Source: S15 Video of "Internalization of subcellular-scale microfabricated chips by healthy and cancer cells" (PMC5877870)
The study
The authors make chip-like "tags" (two aluminium coil layers encased in silicon oxide, about 1.5 µm thick, in four lateral sizes from 12 × 12 to 9 × 21 µm), add them to cultured cancer cells and normal cells without any delivery treatment, and film how cells and tags interact. The tags are test structures and do not transmit.

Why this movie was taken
It is one of three movies of normal human skin fibroblasts (HS895.SK) at day 5 of incubation with tags, part of the longer-term follow-up. Bright field, single view, no fluorescent marker; the coloured bar at lower right belongs to the time stamp. The tag sizes in this field are not stated. 100 frames; the printed clock runs from 0 to about 8 h 15 min, so about 5 min per frame. The scale bar appears to read 10 µm.

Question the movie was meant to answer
After five days with the tags, where are the tags relative to the cells, and what do cells and tags do over several hours?

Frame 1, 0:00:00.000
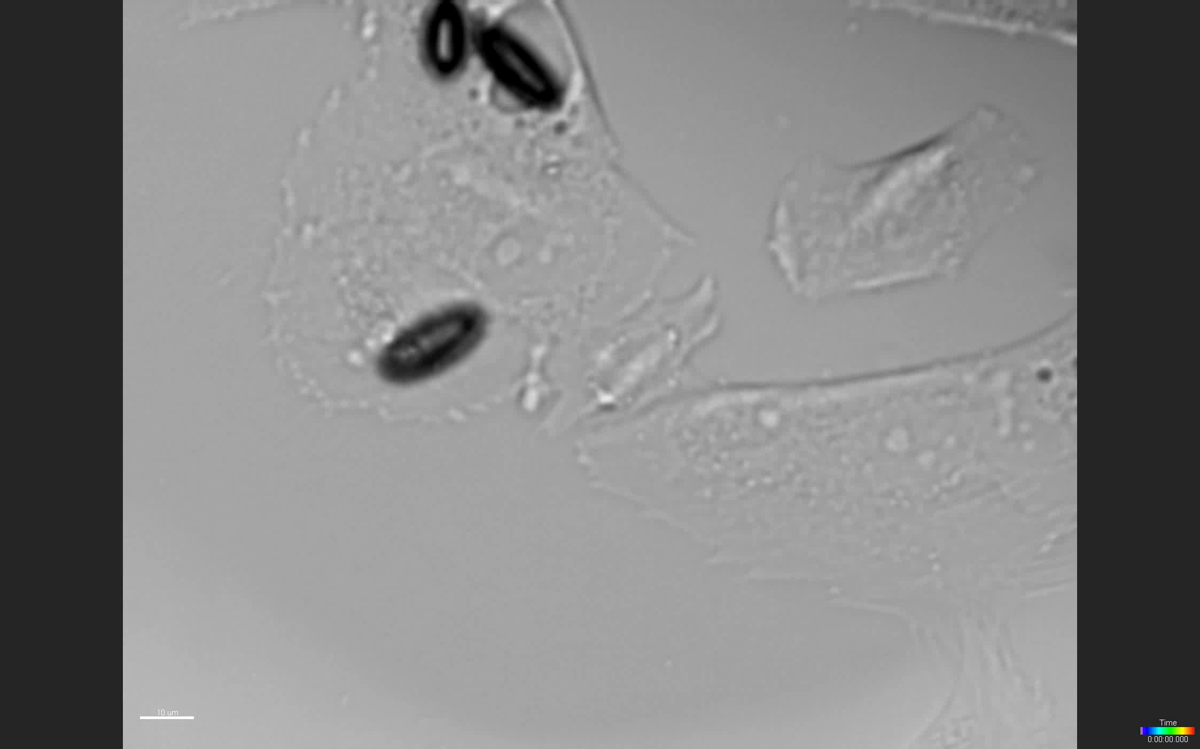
Dermal fibroblasts are adherent, migratory cells. They push out a thin actin-driven lamella, grip the substrate through focal adhesions, and use actomyosin to pull the rear along. Engulfing chips is not limited to professional phagocytes (PMC8446022), and in HeLa cells 3 µm silicon chips were found in loose membrane compartments (PMC7279308). The movie asks whether, after five days, rigid tags large relative to the cell stay with it, and whether it can still spread and crawl.

At the start, one very flat fibroblast, at least 80 µm long, holds three tags within or at its outline. Its nucleus is probably the smooth area containing two round nucleoli. One tag, about 20 µm long and so probably the 9 × 21 µm size, lies between nucleus and margin with bright granules at one end. Two others, about 15 and 21 µm long, sit together on the opposite side. The longer of these already has clear spaces on both sides: a broad lobe between it and the cell's taut edge, and a rounded body facing the cell interior, with vesicles and dark granules around them. That fits a tag inside a large fluid-filled vacuole, but bright field alone cannot show a membrane or exclude tags resting on top.

The cell is well spread: its broad margin has small ruffle-like irregularities, while its opposite edge is taut, suggesting tension. A second large fibroblast, without an evident tag, nearly touches it, with a small spread body wedged between them. Another small, angular body lies apart; either could be a cell or a cell fragment.

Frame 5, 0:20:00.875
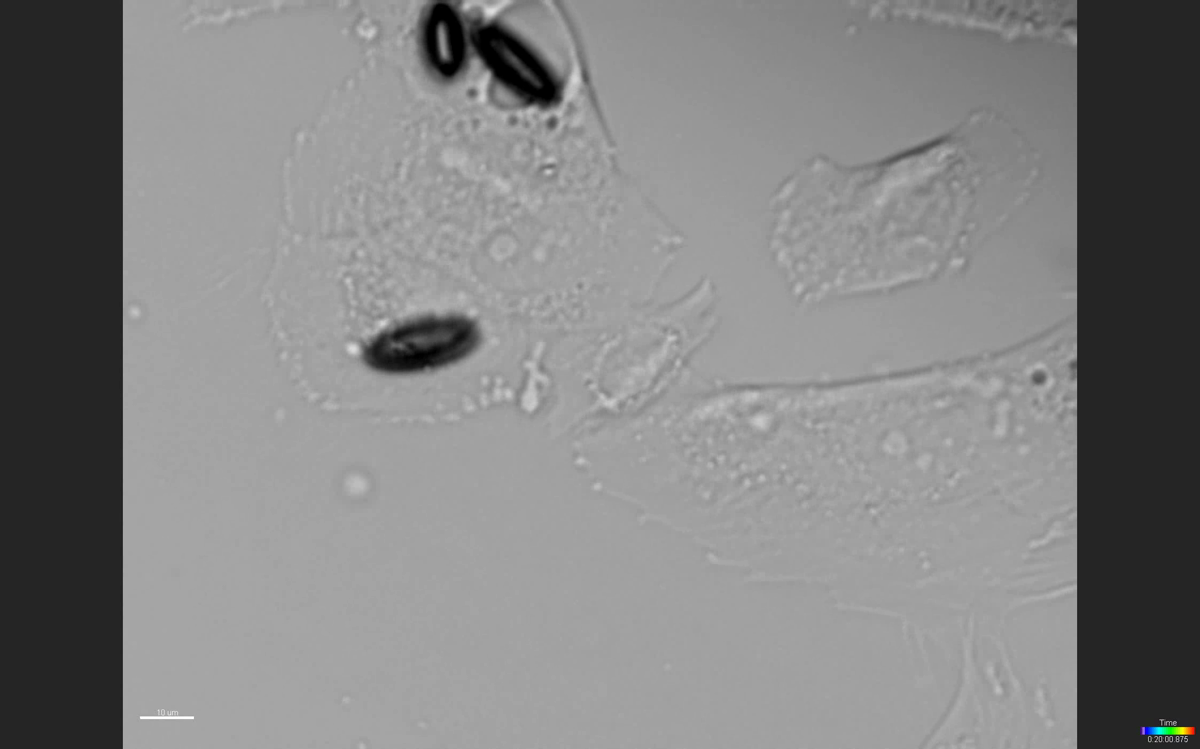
The fibroblast is turning its lone tag while staying spread and anchored. Over 20 minutes the tag swings by about 17°, in steps of roughly 5° with a pause between 10 and 15 minutes, and shifts only about a micrometre relative to the nucleus. The shorter paired tag turns by about 8° the opposite way while the longer one stays within 2°, so each tag feels a local torque and the cell is not rotating as a whole. Probably uneven actomyosin flow or pulling by microtubule motors acts along the lone tag's length. The bright granule stays close to the same end as it turns, which fits a shared cytoplasmic environment, but a tag gripped on top by cortical flow could also rotate.

The cell's margin keeps remodelling its small ruffles without net advance, so protrusion and retraction are roughly balanced.

The separate angular body loses the sharp folded edge at one end within about 5 minutes. Its granular texture and a thin lamella at the other end also become clearer, but the lamella was faintly there at the start and the focus is improving, so this is weak evidence of active spreading.

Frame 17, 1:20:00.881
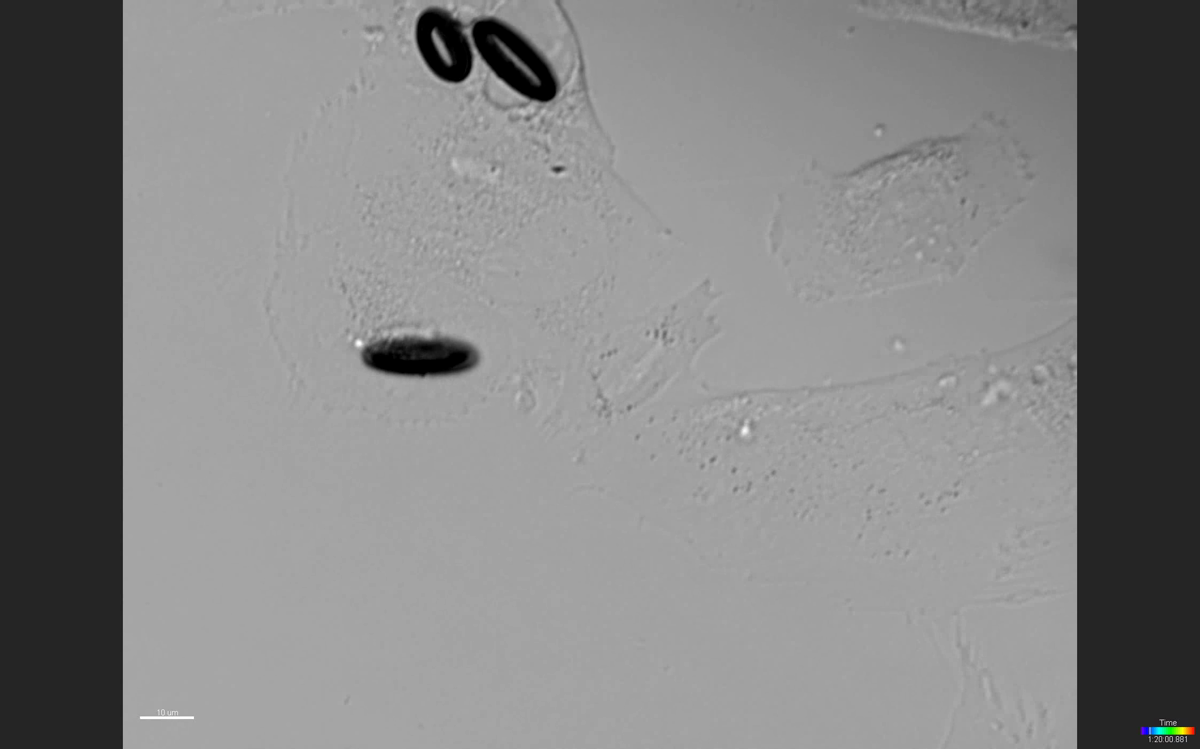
The fibroblast keeps turning its lone tag, but the motion is bounded rather than a steady spin. The tag swings another 15–20° by about 45 minutes, then turns back a few degrees and settles. It also moves roughly 2 µm toward the cell's broad margin, which barely moves, so the tag shifts within the cell's outline. A swing that slows and partly reverses suits competing cortical-flow, motor or cytoskeletal forces that reach a new balance. The bright granule still stays near the same end.

The shorter paired tag turns by about 20° in all, while its longer partner stays within about 2°, so those two are not rigidly locked together. As focus sharpens after about an hour, the rounded clear body beside the longer tag shows a thin, smooth outline, as a vacuole would.

The small wedged body reshapes its thin extension into a more pointed one, with a brief rounded bulge near its tip at about an hour, which suggests active protrusion. The separate angular body keeps its lamella but does not crawl away.

The nucleoli fade as focus changes, so this is not evidence of nuclear change; both large fibroblasts remain spread.

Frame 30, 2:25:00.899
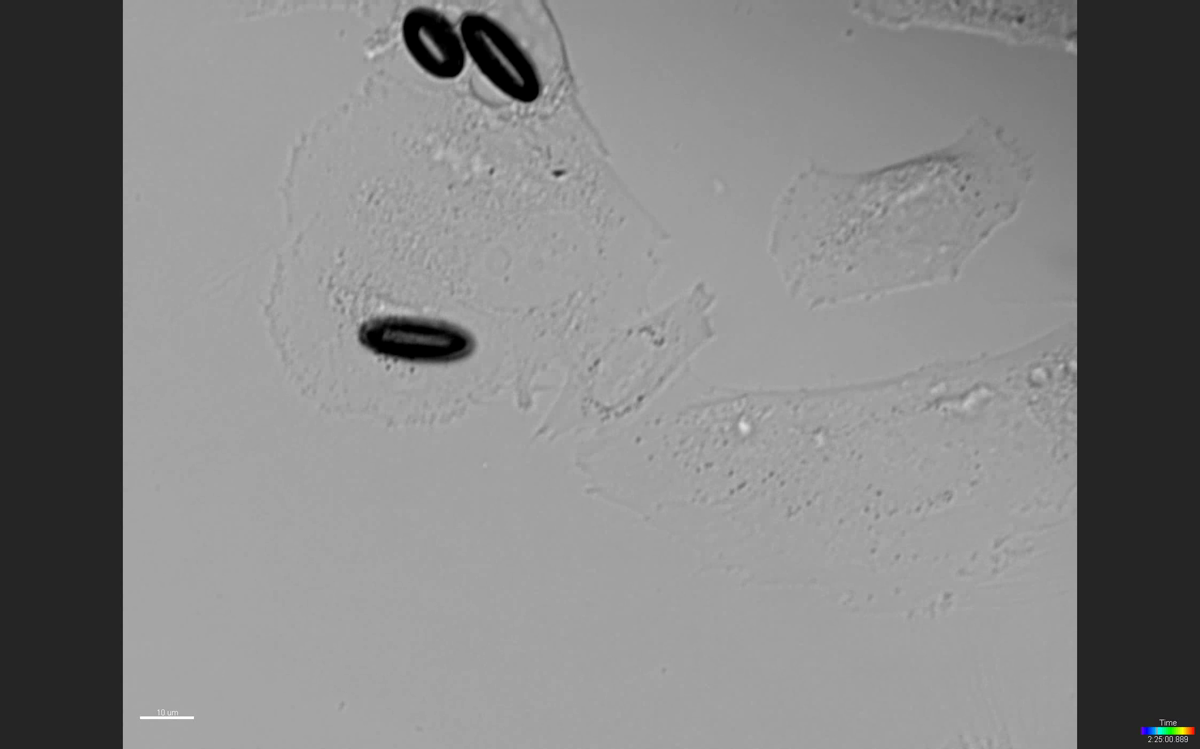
The fibroblast reverses the lone tag's drift, drawing it roughly 3 µm back from the broad margin toward the cell interior. The tag holds its angle until about 1:55, then tilts by 5–8°. The margin stays put, so this is still transport within the cell's outline, probably from shifting cortical or cytoskeletal forces.

The shorter paired tag turns another 14° by about 1:40 and comes to lie nearly parallel to its partner. Both then shift together by 2–3 µm, along with inward bowing of the adjacent taut edge, while the dark granule near the nucleus barely moves. The clear spaces on both sides of the longer tag travel with it. Local contraction or cortical rearrangement probably carries that region; coupling does not prove uptake.

The bright granule separates from the lone tag between about 1:30 and 1:45, drifts off and is no longer seen, so its earlier persistence is weak evidence for a shared cytoplasmic compartment. Nucleoli become visible again, confirming that their fading was focal.

The wedged body shows a pointed process at its base. Beyond the second fibroblast, a ridged process, possibly another cell's, comes away from that cell's edge by about 1:40 and withdraws, leaving thin fibres behind: active detachment and retraction nearby.

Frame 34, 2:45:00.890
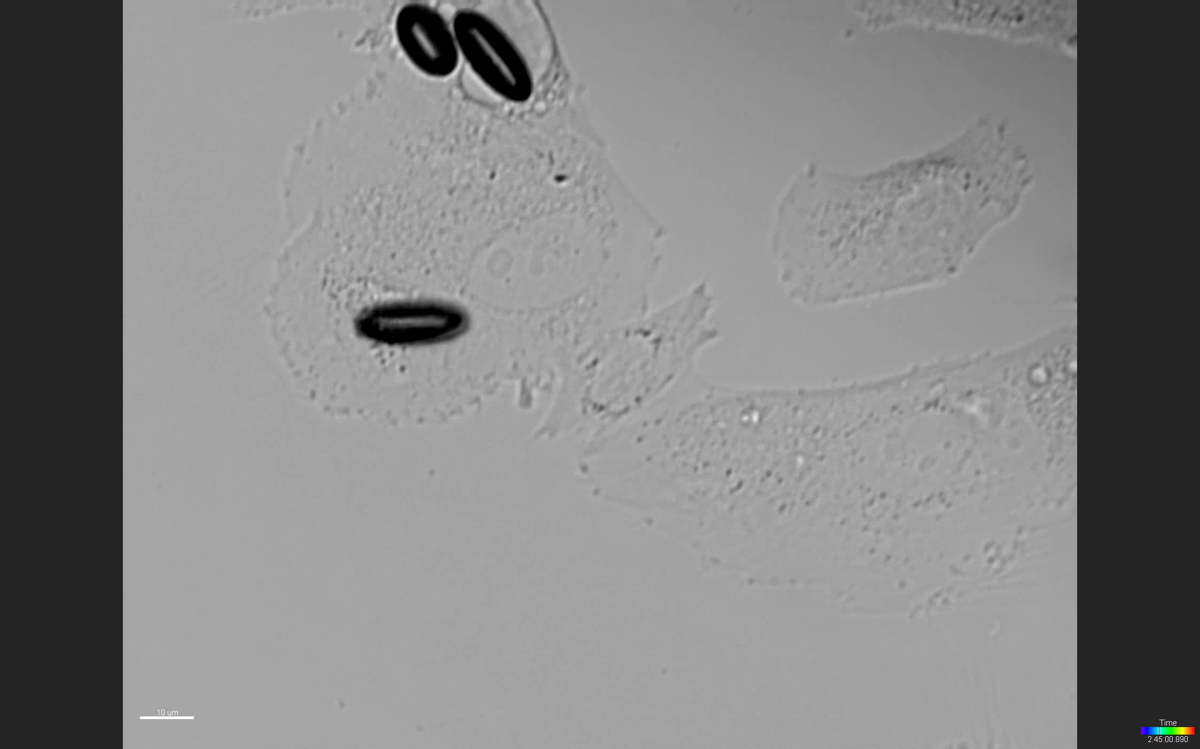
The fibroblast keeps drawing its lone tag inward, now about 3 µm further from the broad margin, and turns it by about 8°, most of it in one step between 2:35 and 2:40. The nucleus and dark granule barely move, so the tag is being transported relative to the rest of the cell, probably by cortical flow or motor pulling acting unevenly along its length. Dark granules near one end lag behind and become more exposed as the tag moves away, arguing against a rigid link between them and the tag.

The paired tags shift together by only about 1 µm. The clear spaces beside the longer one keep their place and size, with small rounded vesicles crowded around them; the outlines look crisper, but focus also changes here, so the compartment itself has not visibly changed.

From about 2:35, the fibroblast's margin indents between two lobes, suggesting local retraction while the rest stays spread.

The separate angular body now shows a rounded, probable nucleus with a nucleolus-like spot, so it is more likely a small cell than a fragment.

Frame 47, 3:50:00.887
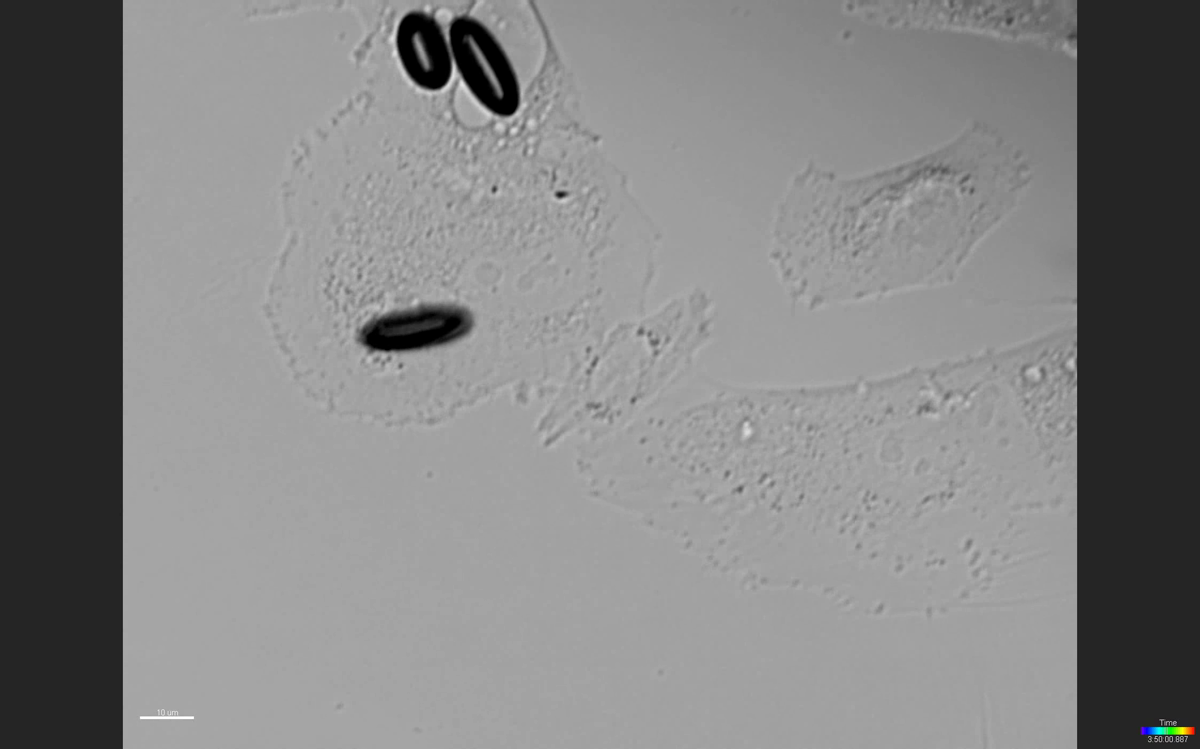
The fibroblast is now shifting its interior as a whole. The nucleoli, dark granule and paired tags all move about 2–3 µm toward the lone tag's side while the outer margin stays nearly still, suggesting contraction or cytoskeletal flow from the paired-tag side. The lone tag ends only 1–2 µm from where it began. It swings another 15–20° by about 3:20, then turns back by rather more than half, again suggesting opposing forces rather than a steady spin.

Beside the longer paired tag, the clear lobe travels with it as both tags turn about 10°. More of the lobe is now in view as it is carried inward, but its depth, about 12 µm from the tag's midline to the outer rim, changes by only about 1 µm, so it is not clearly swelling. Its smooth rim and the small particles that can be seen inside it strengthen the case for a fluid-filled vacuole around that tag, and so for internalisation, although bright field cannot show a membrane. A second, fainter rounded clear body appears among the vesicles nearby from about 3:35, possibly another vacuole. None of this says anything certain about the lone tag.

The taut edge near the pair becomes stepped, suggesting local release of adhesion or tension. The wedged body's base extends as a ridged point, and the small separate cell's rounded front becomes angular without the cell migrating away.

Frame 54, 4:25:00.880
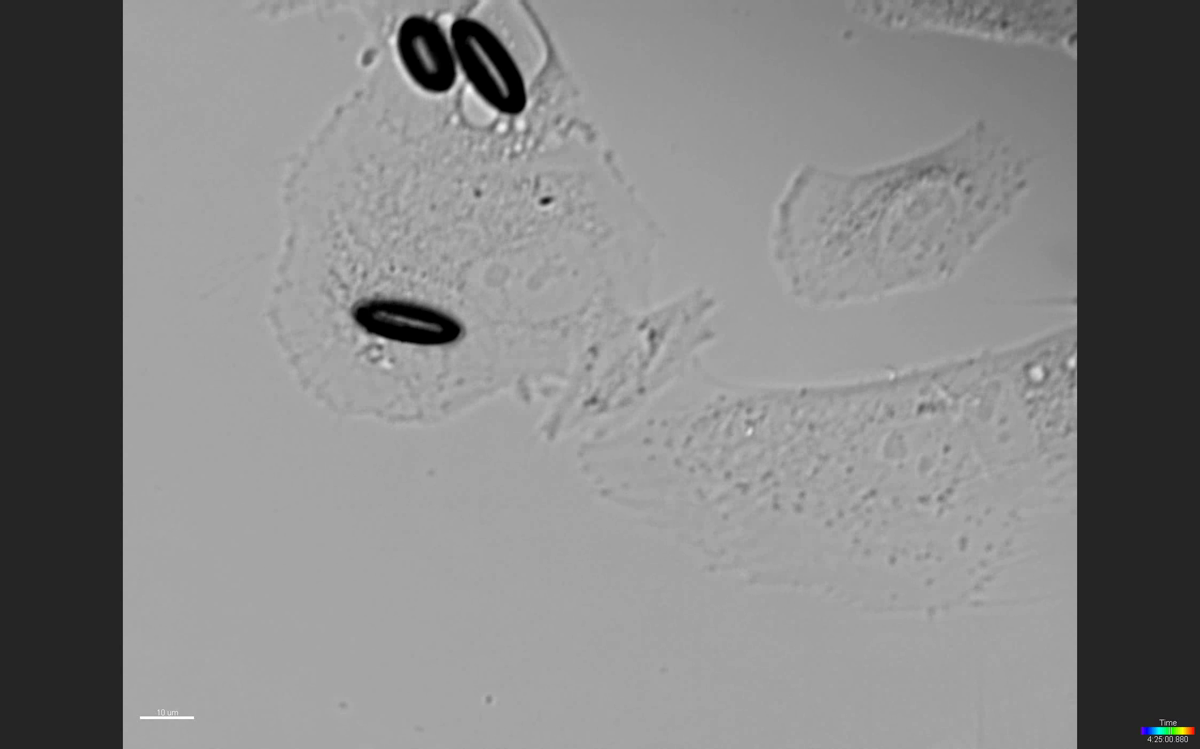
The fibroblast turns its lone tag by another 20° or so, fairly steadily apart from a brief slowing around 4:10, and the end facing the nucleus swings away from it. The nucleoli move about 2 µm one way while the tag moves about 2 µm and the dark granule nearly 3 µm the other way, inside an almost stationary margin. This shear replaces the earlier shared shift of nucleus and granules, so the interior is not moving as one gel; probably different cytoskeletal flows pull on each. The tag's outline sharpens while granules in the neighbouring cells soften, so that is a focus change and says nothing about the tag lying flatter.

A small refractile cluster stays put as the tag's outer end pivots away, again arguing against a firm link. The paired tags move only about 1 µm and keep their clear lobe, so the probable vacuole persists.

The taut edge straightens again below the step, suggesting restored tension, though small ruffles remain where the step was. The wedged body looks more ridged, but its folds come up as the focal plane moves, so contraction is not established. The separate cell shows its probable nucleus clearly, without migrating.

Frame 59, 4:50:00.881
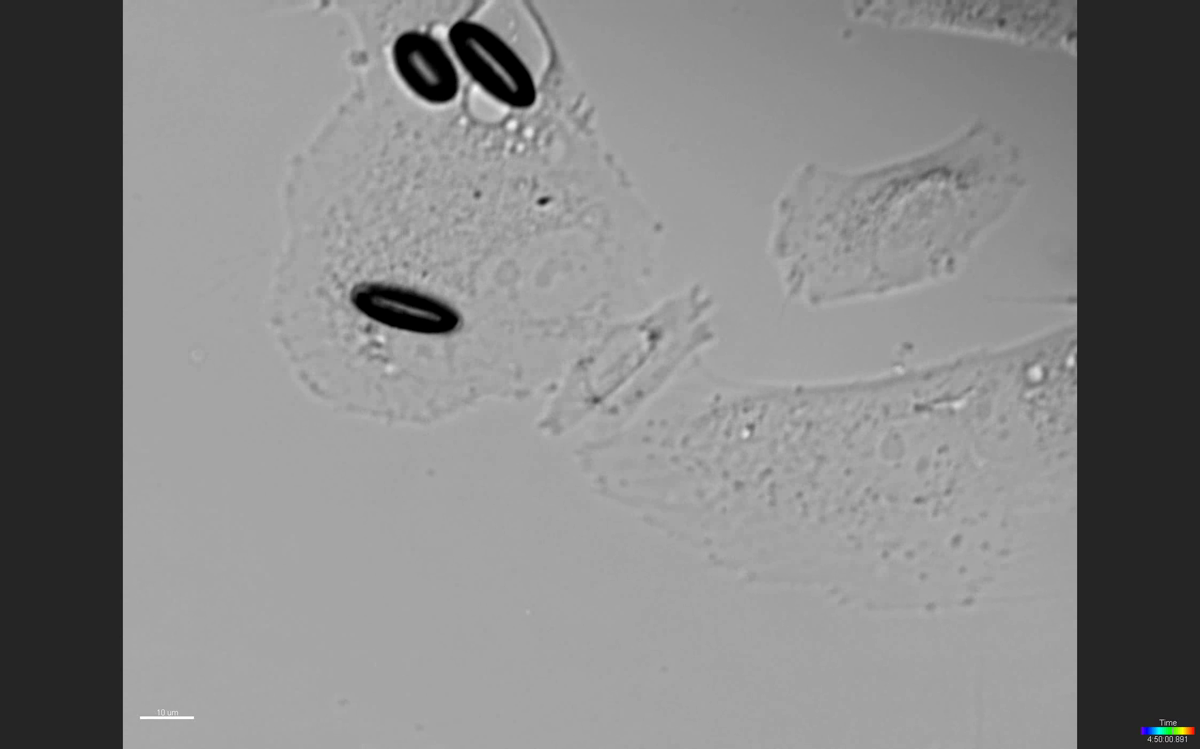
The fibroblast draws its lone tag about 2 µm toward the paired tags, away from the nearby margin, while the margin itself barely shifts. The tag turns another 5–7° by 4:40 and then gives back about 2°, so the faster swing is settling. The dark granule hardly moves and the nucleoli shift only 1–2 µm, which again suggests local force, probably cortical flow or motor pulling, and not bulk flow. The refractile cluster stays behind as the tag leaves it.

At the pair, the shorter tag slides about 2 µm along its partner and both turn by about 10° in the same sense, so they share a torque yet remain free to slide past each other. The clear lobe stays beside the longer tag, and the faint rounded clear body among the adjacent vesicles is still there and easier to see, possibly another vacuole.

The wedged body shows a smooth central area between sharp ridges, probably by rearranging its folds. The separate cell develops small, rounded irregularities along one edge without migrating, consistent with local remodelling.

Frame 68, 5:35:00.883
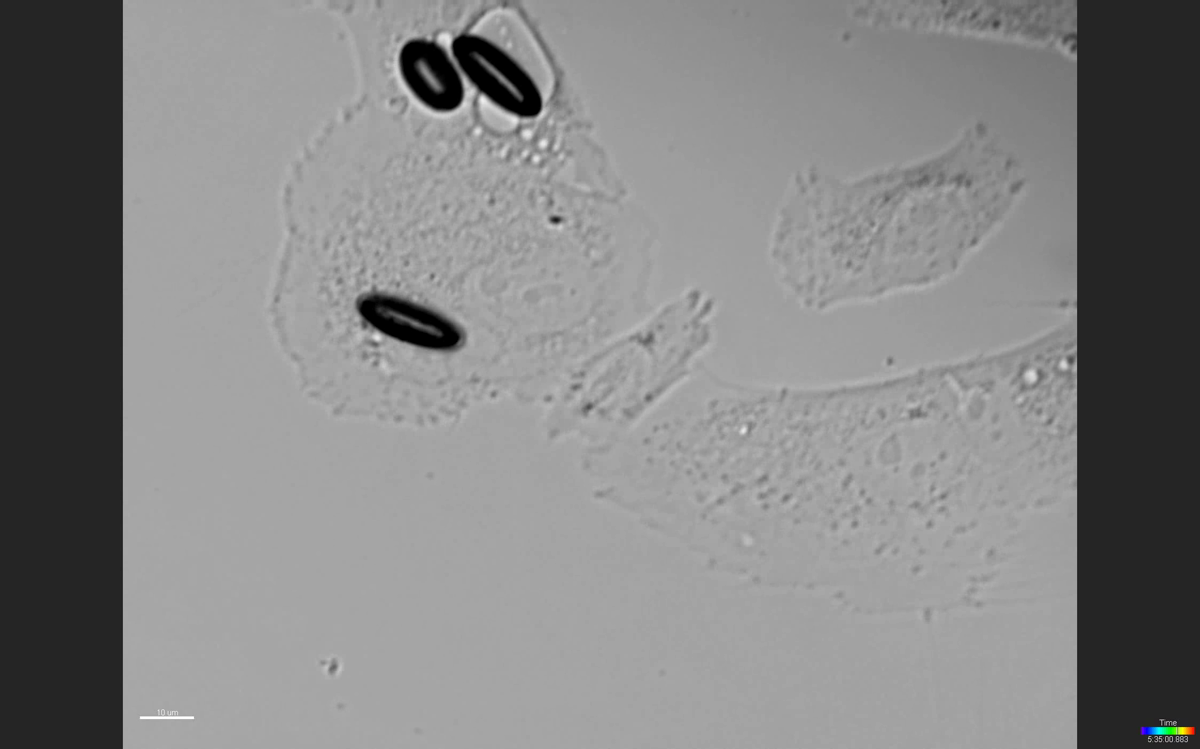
The fibroblast again carries its interior across a nearly fixed footprint, toward the lone-tag side: the dark granule moves steadily by about 4 µm, the nucleoli by roughly 3 µm and the paired tags by about 2 µm. The opposed motions seen earlier have given way to a shared one, probably driven by contraction or cytoskeletal flow from the paired-tag side. The lone tag joins late. It first turns back by 5–8° until about 5:05, then reverses by 10–15° as it moves about 3 µm toward the margin. Its blurring around 5:05 coincides with a focus shift across the whole field, so it is not evidence of tilting.

The clear lobe beside the longer paired tag becomes shallower, from about 11 to 10 µm between the tag's midline and its rim, and squarer as the cell edge draws in against it. Its far end has now come into view, so the lobe can be seen as one closed, smooth outline; the rounded clear body on the tag's other side travels with it. Both fit a large vacuole with the tag lying across it, though a membrane continuous past the tag is not resolved.

The edge near the pair gives way to a notch with a thin, angular flap, suggesting local retraction. The separate cell draws in a corner without migrating.

